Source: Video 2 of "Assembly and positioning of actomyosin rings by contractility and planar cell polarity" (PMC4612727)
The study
The authors film actin in the notochord of Ciona embryos, a single file of 40 post-mitotic cells that elongate along the anterior-posterior axis. Earlier work found a ring of actin and myosin around the basal cortex at the equator of elongating cells. They ask what sets the position of this ring, using drugs, a polarity mutant and a physical model.

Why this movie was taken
It follows actin at high time resolution during treatment with blebbistatin, an inhibitor of myosin II ATPase (100 µM in the methods). The cells recorded were already elongated, with an equatorial constriction and a broad actin ring. They express mCherry-UtrCH, which binds endogenous actin filaments; brighter grey means more actin. Single panel, confocal maximum projection. Anterior is left in the matching figure; the lateral domains, where a cell meets its neighbours, are at its left and right ends. One frame every 15 s; the printed clock runs 0 to 85.5 min, but when the drug was added relative to 0 is not stated. Scale bar probably 10 µm, as in the figure.

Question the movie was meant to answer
How do cortical actin and cell shape behave over time when myosin II activity is inhibited?

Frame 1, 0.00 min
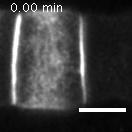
This is one cell of the *Ciona* notochord, a single-file rod that stiffens and lengthens the tail. Its lateral domains press against the neighbouring cells in front and behind, and its basal cortex forms the cylinder's curved outer surface, facing the surrounding sheath. In elongating cells, actin filaments and myosin II form a ring around the basal equator. Myosin II pulling on actin should generate circumferential tension, which squeezes the girth and, because cell volume is roughly conserved, favours lengthening. The tension may also draw cortical actin toward the equator, while filament turnover disperses and replaces it. Blebbistatin holds myosin in a weakly actin-bound state, so the experiment asks which features of ring and shape need continuous pulling.

At clock zero, UtrCH reports a broad equatorial band, an irregular mesh with brighter patches rather than a tight cable, flanked by actin-poorer cortex. The lateral domains are the most actin-rich, though seeing them edge-on exaggerates this. The neighbours are much dimmer, probably from mosaic expression, so most of the signal belongs to this cell. Its visible basal edge is nearly flat or slightly convex, without a clear furrow. Tension may already have fallen, but the drug timing is unknown and this frame cannot settle it.

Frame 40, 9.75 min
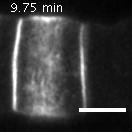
The cell is losing actin from the posterior side of its equatorial band, so the ring becomes narrower and slightly anterior of mid-length. The band's posterior margin retreats by a little over 1 µm in the first 8 min while the lateral domains hardly move, and the band's centre goes from almost mid-length to about 1 µm anterior of it. With myosin's pulling impaired, central actin may be less well held; slight tilt could contribute, and this is no tightening into a cable.

The actin network inside the band keeps remodelling. The bright patches and strands of one moment cannot be matched to those minutes later, so filaments are probably assembling, disassembling and rearranging; in elongating cells without the drug, ring actin recovers from bleaching with a half-time of about 54 s (PMC3913557). By 9.75 min short, roughly circumferential streaks lie within the band, suggesting that some filaments or bundles remain aligned around the girth.

From about 5 min, UtrCH brightens at one equatorial basal edge and becomes a flat, dense strip. This may be local actin accumulation, but the cell is also drifting sideways, and a slight roll or focus change could bring more cortex edge-on. Cell length and girth barely change, and no furrow appears. The posterior lateral domain dims, which bleaching or focus could explain.

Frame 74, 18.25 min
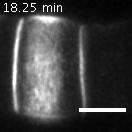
The cell is gaining actin in its equatorial band, so myosin II pulling at full strength is apparently not needed to keep actin there. From about 14 min UtrCH fills the band more evenly: the separate streaks of 9.75 min give way to a fine, dense mesh, and by 18.25 min brighter patches stand out on one side of the girth. The band neither narrows nor spreads, and the flanking cortex stays actin-poor. Assembly is therefore probably outpacing loss locally. Myosin helps break and turn over filaments in other systems, so inhibiting it could have this effect here.

The equatorial edge strip has thickened into an inward-pointing wedge, which makes real accumulation more likely than roll alone. The lateral domains dim as the band brightens, which argues against a general brightness change, though refocusing on the basal cortex could contribute. One lateral domain bows further into its neighbour and its ends curve inward, perhaps early rounding as tension balance shifts. Length and girth barely change, and no furrow forms.

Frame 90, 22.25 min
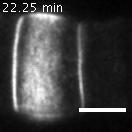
The cell is keeping its actin band while the whole band shifts toward the anterior lateral domain and actin is redistributed around the girth. The band's posterior margin comes about 0.7 µm nearer the anterior domain in 4 min, leaving the band's centre roughly 1.6 µm anterior of mid-length. Actin is still confined to a band, but its confinement to the equator is weakening, as expected if myosin II pulling normally centres it.

UtrCH patches rearrange within about a minute. From about 21 min a larger dense region persists on one side of the girth, while the mesh elsewhere stays thinner and patchier. Local assembly, slower filament loss or gathering by residual contraction could each produce this, and a slight roll could exaggerate it. The band does not collapse into this cluster, and the cortex toward the posterior lateral domain stays actin-poor.

The inward wedge at the basal edge had flattened into a strip by 19 min, so it is weaker evidence for lasting accumulation than I suggested. The basal surface there bulges slightly more, perhaps from lower circumferential tension, but sideways drift makes this uncertain. The anterior lateral domain dims a little further. The cell is about 0.3 µm shorter, and no furrow appears.

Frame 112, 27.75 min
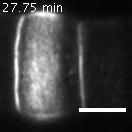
The cell is dispersing its local actin cluster while keeping the band, so the cluster was a transient state of a network that keeps turning over despite weakened myosin II. UtrCH shows the dense region drawn into an oblique streak by about 23 min and loosened by 25 min. Short circumferential streaks appear near 26 min, then patches spread further around the girth, mostly in the band's anterior half. Local disassembly with new assembly elsewhere would explain this; sliding by residual motor activity is possible. Some filaments probably still align around the girth.

The cortex toward the posterior lateral domain stays actin-poor. The band holds its position about 1.6 µm anterior of mid-length, neither returning to the equator nor building a tight cable.

The cell continues to shorten slightly. The anterior lateral domain moves about 0.3 µm toward the cell's middle, while the posterior one hardly moves, and the anterior domain keeps its outward bow with inward-curving ends. A shorter cell with bowed ends fits slow relaxation as circumferential tension falls; pressure from neighbours or slight tilt could also contribute. Girth is nearly unchanged, and no furrow forms.

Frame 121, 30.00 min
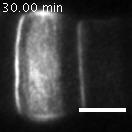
The cell is concentrating actin again on one side of its band, so the dispersal I described earlier was temporary. The separate UtrCH patches blend into a broad dense mesh by about 28.5 min. Between 29 and 30 min this gives way to a single cluster in the band's anterior half, with an oblique extension at 30 min, while the mesh elsewhere becomes finer and more even. The cluster lies between two of the former patches. They may have been gathered by residual contraction or crosslinking, or lost while new filaments assembled between them; single filaments cannot be followed here to decide. Local clustering comes and goes within minutes while the band keeps its place, consistent with turnover under weakened myosin II.

Small changes in cell shape now add up. The cell has shortened from about 14.4 µm at the start to 13.5 µm, while its girth at the band has grown by roughly 1 µm, so the basal surface bulges gently. Shorter and fatter is what loss of circumferential tension predicts, though tilt could mimic part of it. The flanking cortex gains no obvious actin and no furrow forms. The posterior lateral domain dims clearly and the anterior one slightly, through actin loss, bleaching or focus.

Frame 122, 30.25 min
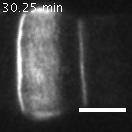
The cell keeps its broad actin band anterior of mid-length, but the change between these frames cannot be read as 15 s of biology. The anterior lateral domain brightens and shifts about half a micrometre toward the cell's middle, the cell moves sideways, background rises, and the band's texture changes, all at once. Another blebbistatin recording from this study jumps at the same printed time (Video 3), so the film was probably taken in half-hour blocks. Some unrecorded minutes, with refocusing, explain the jump better than sudden contraction or actin assembly.

UtrCH still shows a cluster in the band's anterior half, smaller and dimmer than before, with finer mesh around it. The cluster may have been dispersing or re-forming during the gap, and a different sampling of the curved basal cortex could also alter it. The band lies slightly closer to the anterior lateral domain; this continues the earlier direction of movement, but tilt at the restart could add to it.

The posterior flanking cortex remains actin-poor and no furrow forms; the basal surface at the band bulges a little more. The anterior brightening also makes focus a likelier cause of its earlier dimming than lasting actin loss or bleaching.

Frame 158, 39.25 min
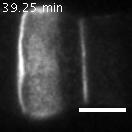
The cell is losing its local actin cluster and some of the actin in its band, while the band keeps its distance from the anterior lateral domain. The UtrCH cluster is still distinct at 31.75 min, gone by 33.25 min, and followed by broader, shifting patches. By 39.25 min the mesh is finer and dimmer, thinning most toward one side of the girth. Filament loss is probably now slightly outpacing assembly under weakened myosin II pulling. The posterior lateral domain brightens slightly, which argues against uniform bleaching, although focus could contribute.

The band stays about 7 µm wide. The posterior lateral domain moves away from it by about half a micrometre or more, so the actin-poor posterior cortex widens; the flanking cortex gains no clear actin.

The cell stops shortening at about 13.2 µm near 33 min and is slightly longer by 39.25 min. Its basal surface still bulges outward by more than 1 µm at the band, the opposite of a furrow and a sign of low circumferential tension. The anterior lateral domain dims toward its ends and develops a small kink into the cell beside its brightest stretch, so its outward bow lessens, perhaps from uneven tension or pressure between neighbours.

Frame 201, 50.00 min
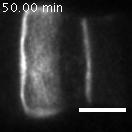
The cell is again gathering actin into local structures within its band. UtrCH shows an even mesh at 41 min, a thin, bent, roughly circumferential strand near the band's anterior edge at 42.75 min, then oblique streaks. By about 47 min there is a compact cluster, which loosens by 50 min into a patch with oblique strands fanning to one side. Assembly, crosslinking or residual myosin II pulling could each gather and align filaments; the order of events cannot separate them. The recurrence does suggest a network that keeps reorganising under blebbistatin, and the band's overall brightness no longer falls, making steady actin loss less likely.

The band also comes nearer the anterior lateral domain, by a little under 1 µm. The anterior domain moves posteriorly by about 0.5 µm and the posterior one by about 0.9 µm, while the band's posterior margin stays put or edges forward, so the actin-poor posterior cortex widens by about 1 µm. Weaker central pulling would allow this. The band does not spread into that cortex or tighten into a cable.

The posterior domain bows slightly outward, and the anterior domain's kink softens into a gentle inward bend. The cell is about 0.4 µm longer, the basal bulge at the band eases slightly, and no furrow forms.

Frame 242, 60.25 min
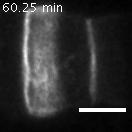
The cell's actin band is still moving closer to the anterior lateral domain, continuing a slow loss of centring under weakened myosin II. The anterior domain drifts posteriorly by about 0.7 µm and the posterior one by about 1 µm, yet the band's posterior margin barely moves. The band therefore lies 0.5-1 µm nearer the anterior domain and the actin-poor posterior cortex widens. An anterior polarity cue could hold or draw actin there once central contraction weakens: a review of *Ciona* notochord describes ring position as a tug-of-war between planar polarity and contractility (PMC7661463). Tilt, or actin loss from the posterior margin alone, could also contribute.

The network still turns over: the strands loosen by 53.5 min, a compact UtrCH cluster forms by about 56 min and persists past 58 min, and by 60.25 min it opens into curved strands. Clustering thus persists under blebbistatin. Both lateral domains dim, through actin loss, bleaching or focus.

The cell lengthens a further 0.3-0.4 µm because its posterior contact moves faster than its anterior one. Girth barely changes, and no furrow forms.

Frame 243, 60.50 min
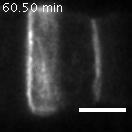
The cell keeps its actin band well anterior of mid-length, but more than 15 s has probably passed between these frames. Both lateral domains jump posteriorly together by 0.7-0.9 µm and the band's texture changes at once, as at 30.25 min; another blebbistatin recording jumps at this same printed time too (Video 3). At the drift speed seen on either side, the jump corresponds to roughly six unrecorded minutes, although refocusing at the restart could add to it.

UtrCH now shows a thin oblique strand running from near the anterior domain into a dimmer central patch, in place of the curved strands. Some filaments may be bundled there, but I cannot say when they assembled. The anterior domain looks straighter and has discrete bright spots, which may be uneven contact actin brought into focus.

The band's posterior margin hardly follows the lateral domains, just as during the gradual drift before. A slow shift continuing through the gap therefore explains the smaller spacing between band and anterior domain at least as well as a changed view does. The band's centre now lies about 3.6 µm anterior of mid-length. Length and girth are nearly unchanged, and no furrow forms.

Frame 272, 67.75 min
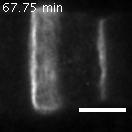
The cell's actin band continues to approach the anterior lateral domain, gradually, within uninterrupted recording. Both lateral domains drift posteriorly by roughly 0.8 to 1 µm while the band's posterior margin stays almost still. The band may be anchored through the basal cortex to the surrounding sheath, or may be losing posterior actin as weakened myosin II centres it less well; slow tilt remains possible.

Inside the band, UtrCH shows the oblique strand gone by 61.75 min, a compact patch, then a curved strand reaching the anterior domain at 63 min, which loosens within a minute. From 65.25 min a small patch persists near the posterior margin, later beside short circumferential streaks. Actin is therefore not simply flowing forward as a sheet, and some filaments probably still align around the girth.

The posterior domain becomes wavier, probably from uneven tension or pressure. The cell lengthens slightly again, by about 0.3 µm; girth barely changes and no furrow forms.

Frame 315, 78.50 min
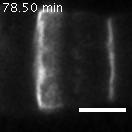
The cell's equatorial actin band has become an anterior one. Under weakened myosin II, it now lies against the anterior lateral domain, while the middle and posterior basal cortex is largely actin-poor. The anterior domain drifts posteriorly by about 1.4 µm and the posterior one by nearly 2 µm, while the band's posterior margin moves little, so the band is compressed into a zone about 3.5 µm deep. Loss of central contraction, with actin retained or renewed near the anterior contact, fits this; the still margin also remains compatible with a hold on the sheath. Slow tilt could add to the effect.

The band also thins. UtrCH loses its small posterior patch by about 72 min, and by 78.50 min shows a dimmer, uneven mesh. Meanwhile, from about 72 min, a dense spot builds at the anterior domain next to where the patch lay and thickens inward, becoming most prominent near 77 min. Band actin may be merging with contact actin or assembling there anew. The equatorial basal edge strip dims as well. Faint patches near mid-length barely exceed background, so they are not evidence of a new ring.

The cell lengthens by a further 0.5 µm, continuing its slow elongation since about 33 min; girth barely changes and no furrow forms.

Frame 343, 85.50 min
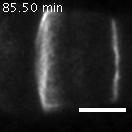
The cell ends the movie with most of its basal actin near its anterior end, and the equatorial ring has not recovered under weakened myosin II. The anterior dense spot spreads out by about 83 min, and UtrCH then shows a smoother, broader stripe between the domain's two corners. The remaining mesh behind it thins and narrows, consistent with turnover and loss or forward redistribution of band actin.

The corners and posterior domain move posteriorly by about 1 µm, while a faint outline still bulges anteriorly. The stripe may therefore be actin along the near basal rim, with the contact bowing beyond it. A tilted contact seen obliquely could look similar, so some of what I called merging with contact actin at 78.50 min may be overlap.

Corner-to-corner length and girth barely change, and no furrow forms. The movie suggests that full myosin II activity is needed to keep actin centred, but not for its turnover; without an untreated cell or a known drug time, this remains an inference.

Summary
A notochord cell elongates partly by squeezing its girth with a basal ring of actin and myosin II. Myosin pulling should hold tension around the equator and may draw actin there, while filament turnover keeps replacing the ring. At 0 min this blebbistatin-treated cell has a broad, almost central UtrCH band and no clear furrow. The band drifts anteriorly from the first minutes: its centre lies about 1 µm anterior of mid-length by 10 min, 1.6 µm by 22.25 min and 3.6 µm by 60.50 min. It first brightens, to about 1.5 times its starting level near 21 min, then dims. Local clusters form and disperse within minutes (about 21-23, 28-32, 47-48 and 56-58 min), so the network keeps remodelling. By 78.50 min the band lies against the anterior lateral domain, and by 85.50 min it is a stripe there with a thin remnant mesh. Cell shape changes in two phases: length falls from about 14.4 to 13.2 µm by 33 min while the basal surface bulges at the band, then rises to about 15.2 µm. The jumps at 30.25 and 60.50 min are probably breaks in recording, so the whole process took longer than the clock shows.

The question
For actin the answer is fairly clear: the band strengthens, keeps turning over, moves anteriorly and thins, without scattering evenly (0, 22.25, 39.25, 60.50 and 85.50 min). Cells in the two other blebbistatin movies shift their bands anteriorly too (Videos 3 and 4), so tilt of this one cell is an unlikely cause. Full myosin II activity therefore seems necessary to keep actin centred, in line with a described tug-of-war between contractility, which centres the ring, and planar polarity, which favours the anterior side (PMC7661463). No new equatorial ring forms here, but one does in Video 3 after about 75 min, so the anterior state may not be final. Thinning is not just bleaching, because the posterior lateral domain stays about equally bright after 32 min while the band fades. For shape, early shortening and bulging fit loss of circumferential tension, but the expected constriction is already unclear at 0 min, so its relaxation is not shown. There is no matched untreated cell and the drug timing is unknown.

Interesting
1. The lateral domains travel about 6-7 µm posteriorly, while after the first 10 min the band's posterior margin stays within about 1 µm in the field. Band actin may be held by the sheath while contacts move past, or may be lost posteriorly and renewed anteriorly. Confidence in the relative motion is high, in anchoring low. Label sheath and membrane as landmarks, and photoconvert band actin.

2. Actin clusters recur under blebbistatin. They could be bursts of Rho- or formin-driven assembly, or residual contraction. Recurrence is fairly certain, its cause is not. Film a Rho activity sensor with actin, and compare formin inhibition and stronger myosin inhibition.

3. The cell shortens by about 8%, then lengthens by about 15% while its equatorial ring is disappearing. The brightest cell of Video 3 does the same (about 13.6 to 13.0 to 15.1 µm). Late lengthening without a central ring could come from residual or anterior contraction, from pull by the rest of the tail, or from unrelated osmotic change. Confidence in the two phases is moderate, in their cause low. Measure three-dimensional volume and girth, and inhibit myosin in the notochord alone.

